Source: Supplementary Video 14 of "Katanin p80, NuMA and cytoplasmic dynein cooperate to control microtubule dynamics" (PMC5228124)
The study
P80 is the non-catalytic regulatory subunit of the microtubule-severing enzyme katanin. Mutations in its gene are found in people with microlissencephaly, a small brain with disordered cortical architecture. The authors study p80 with purified proteins, cultured cells, mouse embryonic brain, and induced pluripotent stem cells (iPSCs) from a patient and from controls.

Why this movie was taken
It is part of a cell motility assay. Patient iPSCs carrying the KATNB1 c.1A>G mutation (p80 lacking amino acids 1-56) were differentiated into neural progenitor cells (NPCs), plated on Matrigel-coated dishes as a conventional 2D culture, and filmed live on an Olympus IX83 inverted microscope. A companion movie shows wild-type human NPCs. There is a single greyscale panel, apparently transmitted light, with no fluorescent marker mentioned. For the analysis, cell centres were tracked by hand. Frame interval and total duration are not stated, and no clock is printed. Scale bar 20 µm.

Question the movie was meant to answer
How, if at all, do NPCs carrying this KATNB1 mutation move and change shape over time in 2D culture?

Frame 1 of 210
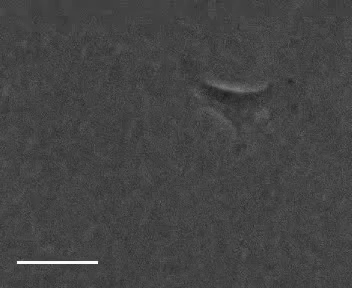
A neural progenitor from a patient's iPSCs sits alone on Matrigel, with no neighbour in view to push, pull or guide it, so any movement should come from its own cytoskeleton. A crawling cell of this kind normally extends an actin-driven lamellipodium, grips laminin-rich matrix through integrins, and pulls its rear in with actomyosin. Microtubules help keep one side as the front by delivering membrane and adhesion regulators and by positioning the nucleus and centrosome. Katanin cuts microtubules, and its p80 subunit enhances that cutting: its C-terminal end binds the catalytic p60, while its N-terminal WD40 domain targets katanin to the centrosome (PMC5668312). This cell's p80 lacks its first 56 residues, at the targeting end, so the assay asks whether it can still polarise, change shape and travel.

At the start the cell appears attached as a three-cornered wedge. Its broadest margin, about 16 µm across and with the strong contrast of a steep change in thickness, already bows inward by about 2 µm between two corners, as non-protruding membrane does under tension; the body narrows on the opposite side to a faint point roughly 12 µm away. No side looks like a spread front, so direction cannot be read yet. The thin edges barely differ from background, so flat lamella may extend unseen. Microtubules and the nucleus are not resolved.

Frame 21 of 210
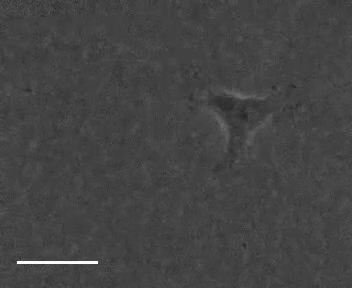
The cell is redistributing its grip among three arms under tension, and the arm opposite the broad margin is growing. That former taper becomes a stalk about 4 µm wide, with its faint end roughly 4-5 µm further out. The broad margin retreats about 1 µm, and late in the interval one of its corners starts to draw in. The thick body has already shifted about 2-3 µm toward the stalk, so it is following the new arm, slightly.

The edges between the arms bow inward, and the flank that was only a faint patch sharpens into a second clear arc. Inward-curved edges usually mark membrane pulled by actomyosin between anchored corners. From one end of the broad margin a thin strand tipped by a dark foot reaches out and is then lost, and smaller dark specks come and go at the other corners, probably ruffles or short filopodia testing the matrix. The stalk is the best candidate for a front.

The mutant cell can still protrude and remodel. Whether its microtubules can stabilise one arm over the others remains open.

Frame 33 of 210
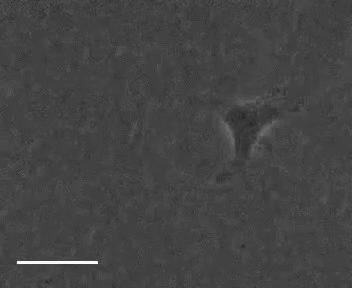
The cell is shifting its grip from three anchors towards two and moving its body as it does so. One corner of the broad margin rounds off and pulls in by about 3 µm, the margin retreats roughly 1.5-2 µm, and the thick body shifts about 3-5 µm toward the stalk and away from that corner. Adhesions at the corner have probably released, letting actomyosin draw in the slack.

The opposite corner meanwhile opens into a wider arm with dark ruffle-like tips, which persist for several frames and then fade as the interval ends; compression blurs this arm, so its loss is not certain retraction. The stalk thins in its shaft, then broadens slightly, and a dark patch lies 2-3 µm beyond its earlier faint end, off to one side, consistent with a thin terminal foot still exploring the matrix.

My view of the stalk as the likely front was too simple, because two arms now compete. The mutant cell can let go of an anchor and carry its body away from it, but has not visibly committed to one direction.

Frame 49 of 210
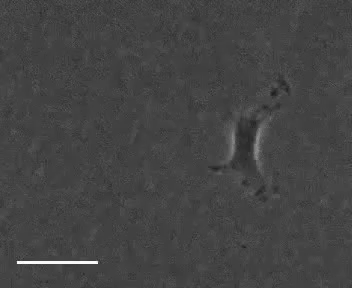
The cell goes on moving its body into the stalk. The wide arm collapses first and its margin pulls back about 3 µm. The dark, thick mass, probably including the nucleus, then shifts a further 2-4 µm toward the stalk, a step no larger than the previous one, and the stalk's shaft widens from about 4 to 6 µm. The likely mechanism is rear actomyosin contraction with traction from new stalk-end adhesions, helped by microtubules that position the nucleus.

The result is a bipolar column with inward-bowed, tense sides. Specks beyond the stalk appear before it finishes forming; the stalk end then splays into a thin spike about 5 µm long and scattered ruffle-like foci, consistent with renewed probing. Opposite it, specks lie near the old arm's tip, probably a thin tether or retraction fibres, though renewed protrusion is possible. The final picture is sharper, so some fine processes may have formed earlier.

The stalk again looks like the front: the mutant cell can translocate its body, but branching at both ends leaves its next direction open.

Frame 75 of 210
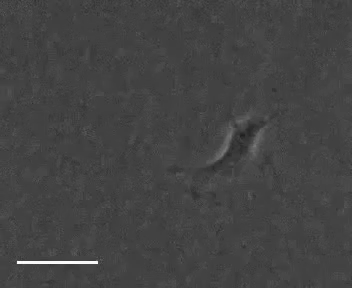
The cell settles a contest between its branches, keeping one stalk-end arm and withdrawing its rivals. The earlier spike thickens into a process with a dark, ruffle-like tip, while the sister branch briefly forms a continuous process with its own foot, then pulls in. The surviving arm widens into a smooth taper ending in low-contrast material; faint foci lie up to about 9 µm beyond the old spike tip, consistent with thin lamella probing the matrix.

The opposite arm also protrudes at first: one fork advances about 3 µm and the arm fills in. I was therefore wrong to favour a passive tether there. It then narrows to a thread and collapses, leaving a fading speck and strand, probably retraction fibre, as adhesions release and actomyosin shortens the rear.

The thick body mainly tilts toward the surviving arm, with little net displacement. The mutant cell can thus select one arm and release its rear; the body has yet to follow.

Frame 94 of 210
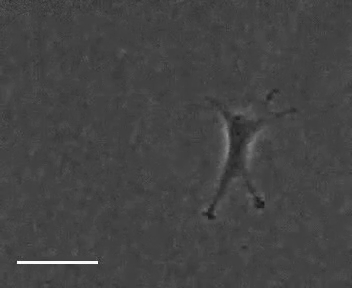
The cell abandons the arm it seemed to have chosen and re-anchors on four processes. That arm first thins to a thread, then disappears, as expected if its adhesions release and actomyosin draws it in. A differently oriented process with a dark foot then appears on the same side of the body. I therefore read the last interval's selection as too final: the choice was not stable.

Foci mark the site of a second, neighbouring arm before its shaft is visible, probably because thin lamella there was already probing. It ends as an 8 µm branch beside an 11 µm one, both with ruffle-like feet. At the opposite end two slender arms spread; one follows the strand I called retraction fibre, so that was probably a live process. The sharper final picture exaggerates how suddenly the shafts emerge.

The body rotates and lengthens, its flanks bowed inward by tension, with little net travel. The mutant cell protrudes vigorously, but balanced pulls may cancel; a defect would need the wild-type comparison.

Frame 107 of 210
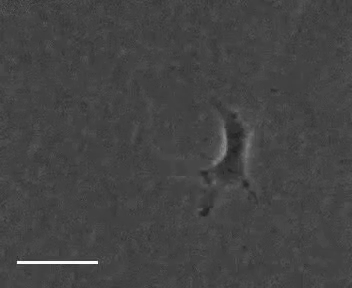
The cell swaps anchors again without committing to one. At the end farthest from the forked branches, one slender arm withdraws and the other shortens to a stub, so grip there weakens. At the forked end the longer branch disappears, while a process about 11-12 µm long projects sideways from the body. It first looks frayed, then straightens and gains a dark, ruffle-like foot, as if tension had drawn it taut. It then collapses to a stub, probably through adhesion release and actomyosin shortening.

The sister branch first becomes a smooth taper, then thins to a beaded thread, consistent with retraction. A foot reappears almost where the lost branch ended, joined to the body by a faint shaft; the cell may be reusing an old adhesion site or a persistent thin process, though compression hides the intermediate steps.

The body broadens at the forked end, probably as withdrawn arms return material, but barely travels. This supports frequent branch turnover with weak persistence, though its link to p80 remains untested here.

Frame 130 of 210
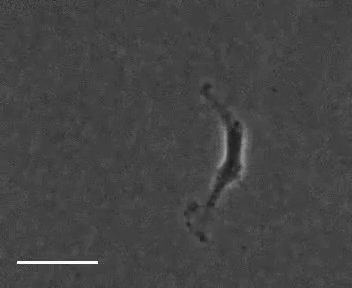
The cell passes through a multi-armed state and resolves it into two opposed processes. At the end away from the fork, the stub quickly re-extends to about 12 µm, so the weakened grip I described there was temporary. The sideways process also regrows to about 11 µm along nearly its old course, supporting reuse of a surviving thin process or adhesive track.

The sideways arm then collapses to a stub. At the same time the re-extended arm opposite the fork fades to a short taper while a side branch with a dark foot grows beside it; that branch later withdraws and the arm regains its length and foot, so grip passes between neighbours at that end. The beaded sister branch, which I read as retracting, recovers into a straight, probably tensed arm about 13 µm long before it too is lost, and its corner rounds off. Meanwhile the remaining fork arm thickens as the adjoining body bends into it, consistent with cytoplasm entering an arm that holds; its tip trails into a thin, beaded, branched process.

The narrower, higher-contrast body is probably thicker, but barely travels. The mutant cell can become bipolar again, yet opposing anchors still give it no clear front.

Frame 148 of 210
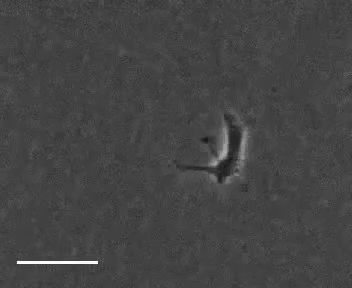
The cell breaks its two-ended hold and shifts grip to processes on the concave side of the body. The fork arm first wins out: its beaded branches give way to one straight shaft that runs about 6 µm past the end of the old shaft, though no clearly farther than the beads had already reached, so thin membrane probably filled rather than advanced. It then collapses to a stub in one frame step, probably by adhesion release and actomyosin shortening, so I was wrong to read its thickening as a sign that it would hold.

A faint, frayed process flanks that arm before the collapse, then becomes a taut shaft about 10-11 µm long with a dark foot. Its early presence suggests the replacement anchor was forming before the old one let go, though compression exaggerates the suddenness. The foot then fades, while a shorter process with its own foot emerges nearby.

The opposite arm loses its foot and later shortens by about 6 µm. The body turns more compact but barely travels, so even a long, thick arm remains reversible in this mutant cell.

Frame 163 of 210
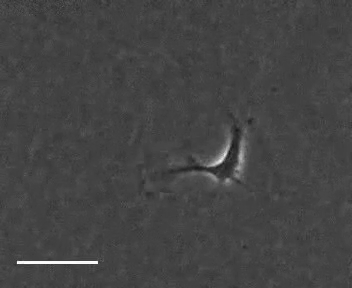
The cell puts its effort into the taut side arm, building a broad exploratory tip on it. The arm first forks into two dark feet. It then spreads into a fan whose curved, ruffle-like edge lies about 5 µm beyond the old tip, as actin-driven lamella would, much like a growth cone. The edge later breaks up and fades, leaving only faint traces farther out; compression may hide thin lamella. The shaft, however, lengthens by about 4-5 µm and its base widens into a smooth taper, consistent with cytoplasm and probably microtubules entering.

The shorter neighbouring process withdraws early. From the far side of the arm's base, another reaches about 8-9 µm, forks at its foot, then collapses to a stub. The body's distal end narrows into thin branches, with a focus reappearing beside it. The thick corner where the arm joins the body stays put, so material is being drawn into the arm from a thinning column rather than the body advancing. Deeply bowed flanks suggest strong tension. The arm is the leading candidate for a front, but earlier thick arms in this mutant cell also collapsed.

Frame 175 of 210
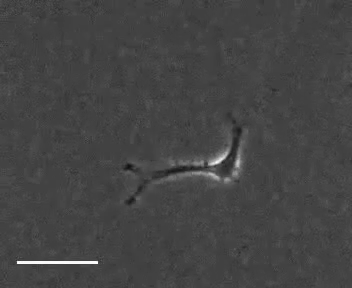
The cell keeps investing in the side arm, turning its exploratory tip into a two-pronged fork. Two dark, ruffle-like feet sharpen where the fan's edge had left faint traces, and branch shafts become visible later, so thin lamella probably survived there and narrowed onto its better-gripped corners. The fading I noted before was therefore probably not a full retraction. One foot moves about 3-4 µm outward and then holds; the other pauses before advancing about 3 µm late on, ending on a clear, straight branch about 7 µm long. The first foot's link to the shaft remains faint.

Behind the fork the shaft becomes continuous and more contrasted for about 17 µm, consistent with cytoplasm, and probably microtubules, filling it. Small foci along its side mostly disappear, as does the short process at the arm's base, while the body's distal end loses its neighbouring focus and keeps a thin, blunt tip. Competing protrusion thus weakens, but the thick body barely moves: this mutant cell sustains a leading arm without yet following it.

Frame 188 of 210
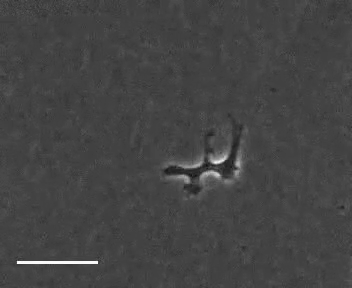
The cell gives up its leading fork and spreads its grip over shorter side branches, so the sustained front I described last time was not secure. First the fork's straight branch disappears, while the foot with the doubtful link to the shaft becomes the tip of one continuous arm; that foot was therefore probably attached all along. The arm then shortens by about 8-9 µm and thickens into a blunt end, consistent with adhesion release and actomyosin drawing its cytoplasm back.

Before this shortening, a dark foot appears beside the arm near the body, above a small stub that had persisted there. It then moves about 2-3 µm outward on a visible shaft. Opposite it, a faint patch is followed by a short, broad process with a ruffle-like foot. New grips thus began forming before the old one failed.

The shape then holds, its flanks bowed between anchors. The body's distal process stays put and the thick corner barely moves: this mutant cell again replaces a front rather than following it.

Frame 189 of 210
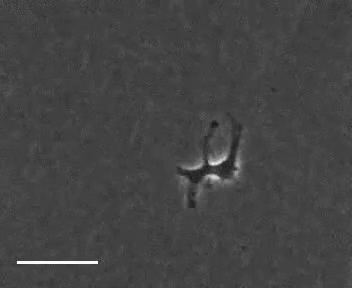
The cell carries its change of grip further in a single frame step: the former leading arm keeps failing while the two newer side processes lengthen. The blunt arm loses about another 3 µm and its swollen end becomes a short, pointed stub, consistent with continued adhesion release and actomyosin shortening. The process on one flank moves its foot about 2-3 µm outward, where it becomes compact and dark. The process on the opposite flank trades its broad, ruffle-like foot for a straight shaft reaching about 3 µm farther, although compression squares off its end, so its true tip is uncertain.

The body now widens smoothly into the base of this second process, which suggests that material from the shrinking arm is being drawn into it. The shape I said was holding was therefore only pausing. The distal process and thick corner stay put, so the mutant cell redistributes its extensions again without moving its body.

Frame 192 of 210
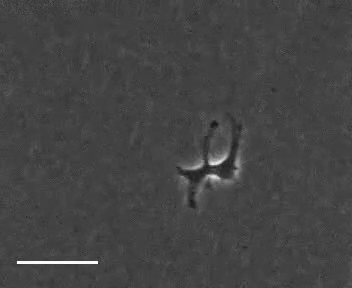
The cell holds its new set of anchors, with no clear extension, release or body movement over these three frame steps. The process whose end looked squared off now shows a narrower, slightly oblique tip at almost the same reach. Its roughly 3 µm gain was therefore probably real, and the tip is more likely coming into clearer view than growing. The compact dark foot on the opposite flank stays in place, and the former leading arm remains a short stub, so neither renewed growth nor further withdrawal is evident.

The flanks stay bowed inward, consistent with actomyosin tension balanced by adhesions at several tips. Because this stillness follows such an abrupt change, my last note may have overstated its speed: compression could have released several steps of gradual change at once. The pause is too short to show that this mutant cell has stabilised any one process.

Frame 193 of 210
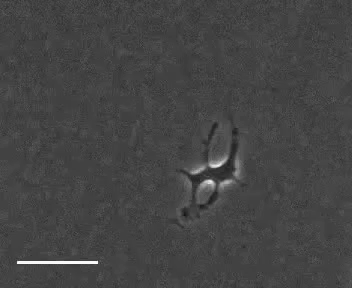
The cell moves its exploratory activity to the flank where the squared-off process had been holding. That process narrows to a thin shaft and now ends in a dark, ruffle-like foot about 2 µm beyond its old tip, with a faint strand a few micrometres farther out, consistent with thin lamella probing the matrix. From the same flank, a second process about 7 µm long curves toward this foot. A faint patch beside the body already marked its base, so it probably began forming earlier.

The former leading arm thins to a thread, probably as its remaining cytoplasm drains. The opposite flank's process loses its compact foot but keeps its reach, and the distal process exchanges its frayed tip for a blunt one.

The whole picture refreshes in this step, so compression probably hid gradual growth, and the pause I reported was partly artificial. The thick body barely moves: this mutant cell adds anchors beside one another without yet following them.

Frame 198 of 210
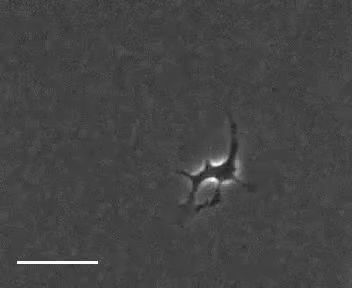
The cell drops one of its longest anchors and keeps the others. The first four frame steps repeat almost the same picture, an encoding hold that says nothing about whether the cell paused. The process opposite the paired ones then shrinks from about 11 µm to a 2 µm stub, consistent with adhesion release and actomyosin drawing it in; because the picture catches up in that same step, the real speed is unknown. The loss of that process's compact foot, reported last time, was probably an early sign of weakening.

On the paired flank, the older process loses its dark foot and its clear shaft ends about 2-3 µm nearer the body, but a blurred patch and faint outlines remain beyond it, so it may be thinning or smeared rather than withdrawn. Its curved neighbour becomes ragged and reaches slightly farther, as if still gripping. At the thick corner, a faint strand gains a dark foot about 2 µm beyond its old end, probably a new probing tip. The distal process grows darker and sends a clearer thread ahead of its blunt end.

The former leading arm persists as a thread, so it has not fully drained. The body barely moves: the mutant cell's distal process outlasts its rivals here, but is not yet followed.

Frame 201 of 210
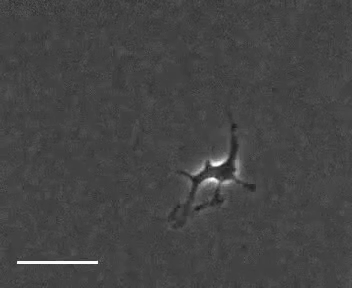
The cell puts new exploratory effort into the older of the paired processes. Its shaft runs on past the point where it had faded and opens into a fan about 4-5 µm wide, whose dark, ruffle-like rim lies roughly 6 µm farther out. This is consistent with actin-driven lamella probing the matrix. A blurred patch and a speck already lay there, so the fan was probably forming earlier and compression exaggerates its arrival in one frame step; it then mostly sharpens in place.

At the thick corner, the new strand becomes a clear, continuous shaft and its foot darkens without advancing much, which suggests that this probe is gaining cytoplasm or thickness. The curved neighbour stays ragged at nearly the same reach, and the distal process holds.

The short stub does not regrow, and the body stays put between bowed flanks. The mutant cell therefore still explores in several directions without moving toward any of them.

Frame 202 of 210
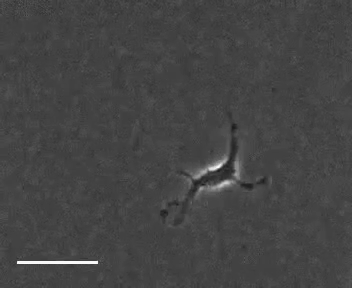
The cell drops its last lateral anchors and becomes a simpler column that grips mainly from its ends. The curved process between the fan and the thick corner disappears, along with the stub on the opposite flank, probably as their adhesions release and actomyosin draws them in. The flank that had bowed inward on either side of the curved process straightens and fills out, consistent with a lost pull there and with cytoplasm returning to the body. The abruptness may be partly compression.

At the thick corner the probing process adds a second dark focus about 3 µm beyond its old foot, bending to a new course; the gap between them probably hides thin membrane. The fan's rim breaks into separate patches, with a compact focus 1-2 µm to its outer side, so probing there is being reshaped, while its shaft holds.

The distal process and the thread stay put. The mutant cell has fewer anchors, but still no clear front or body movement.

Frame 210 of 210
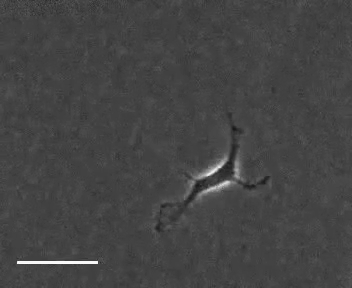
The cell ends the movie extending its fan and giving the arm behind it a stronger base. The fan's separate patches join into an angular outline tied to the shaft, and its dark foot ends about 4 µm farther out, so last time's breakup probably reflected missing detail in a continuous, thin lamella. Most of the advance appears in one frame step, leaving its speed uncertain. The body now tapers smoothly into the shaft, consistent with cytoplasm entering it.

The thick-corner process fills its gap but reaches less than 1 µm farther, supporting the thin membrane I inferred there rather than new growth. The distal process sprouts a side foot about 2 µm long, while the former leading arm's thread fades and shortens, probably retracting.

The thick corner still barely moves, and it has stayed within about 2 µm since the sideways arm first collapsed near the middle of the movie, although the body between its anchors has been remade around it. Across the movie, this mutant cell protrudes, branches and releases anchors readily, but converts little of that activity into sustained travel. Whether p80 loss of function causes this cannot be read from one cell.

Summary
This lone mutant progenitor extends arms that grip Matrigel, while inward-bowed flanks suggest actomyosin tension between them. Microtubules probably help decide which arms last, but they are not visible. No clock is given, so times are frame numbers. The cell starts as a compact three-cornered wedge (frame 1), grows a stalk and moves its body into it by frame 49. It then reverses several choices of arm, reaching a four-process shape by frame 94. It becomes two-ended by frame 130, then builds a side arm with an exploratory fan by frame 163. That arm shortens in two steps (frames 183-184 and 188-189), and several processes replace it (frame 193). By frame 210 three main processes remain, one of them ending in a fan.

The body centre ends roughly 19 µm from its start, once a shift of the whole field of about 1 µm is removed. Some 10-11 µm of this comes by frame 94, most of it before frame 49. From frame 107 on, the thickest corner stays within about 2 µm; the later change comes from one side of the body thinning to a process while the other side fills.

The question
Largely answered for these cells. This KATNB1-mutant cell can protrude, branch, release anchors and relocate, but its processes turn over much faster than its body travels, and no front stays dominant for long (frames 94-148 and 163-193 show arms that form, look favoured and then collapse). In the companion wild-type movie, also 210 frames, cells branch too but their bodies follow: one moves about 35 µm by frame 47, turns, and goes about 45 µm the other way by frame 98 before leaving the field; another travels about 50 µm net between frames 67 and 184. Over 15 frames the second wild-type cell's centre shifts a median of about 9 µm, against under 3 µm here. The comparison assumes equal frame intervals, which are not stated, and rests on very few cells, but it agrees with the authors' caption of clearly impaired movement. What is reduced is travel of the body, not protrusion. Heavy compression, including runs of held frames, makes individual event speeds unreliable.

The movie reports no molecular cause. The lost residues lie at p80's N-terminal, centrosome-targeting end, whereas the C-terminal end binds the severing subunit (PMC5668312), so severing need not be simply lost. The authors' captions say full-length p80 stops dynein-driven microtubule gliding and the truncated form does not, which makes altered dynein control another candidate. In neurons of a dynein-mutant mouse, leading processes advance normally while cell bodies move more slowly (PMC3127822), a similar split.

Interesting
First, the cell's main column in frames 94 and 163 becomes a thin distal process by frame 210, while the bar toward the side arm fills. The old body may become a trailing process as the nucleus and cytoplasm move. Moderately sure; label the nucleus, centrosome and membrane.

Second, some lost processes reappear along nearly the same course (frames 94-130). Surviving thin membrane or adhesive tracks could guide regrowth. Low to moderate confidence, since faint links may be hidden; use a membrane marker with paxillin and TIRF imaging.

Third, new anchors often start before an old arm fails (frames 130-148 and 175-189). Tension or limited cytoplasm shared between arms could make them compete. Moderately sure of the order, unsure of the cause; cut one arm with a laser, or inhibit myosin II, and follow the others. Imaging EB3 comets in wild-type, mutant and rescued cells would test whether microtubule entry predicts survival.

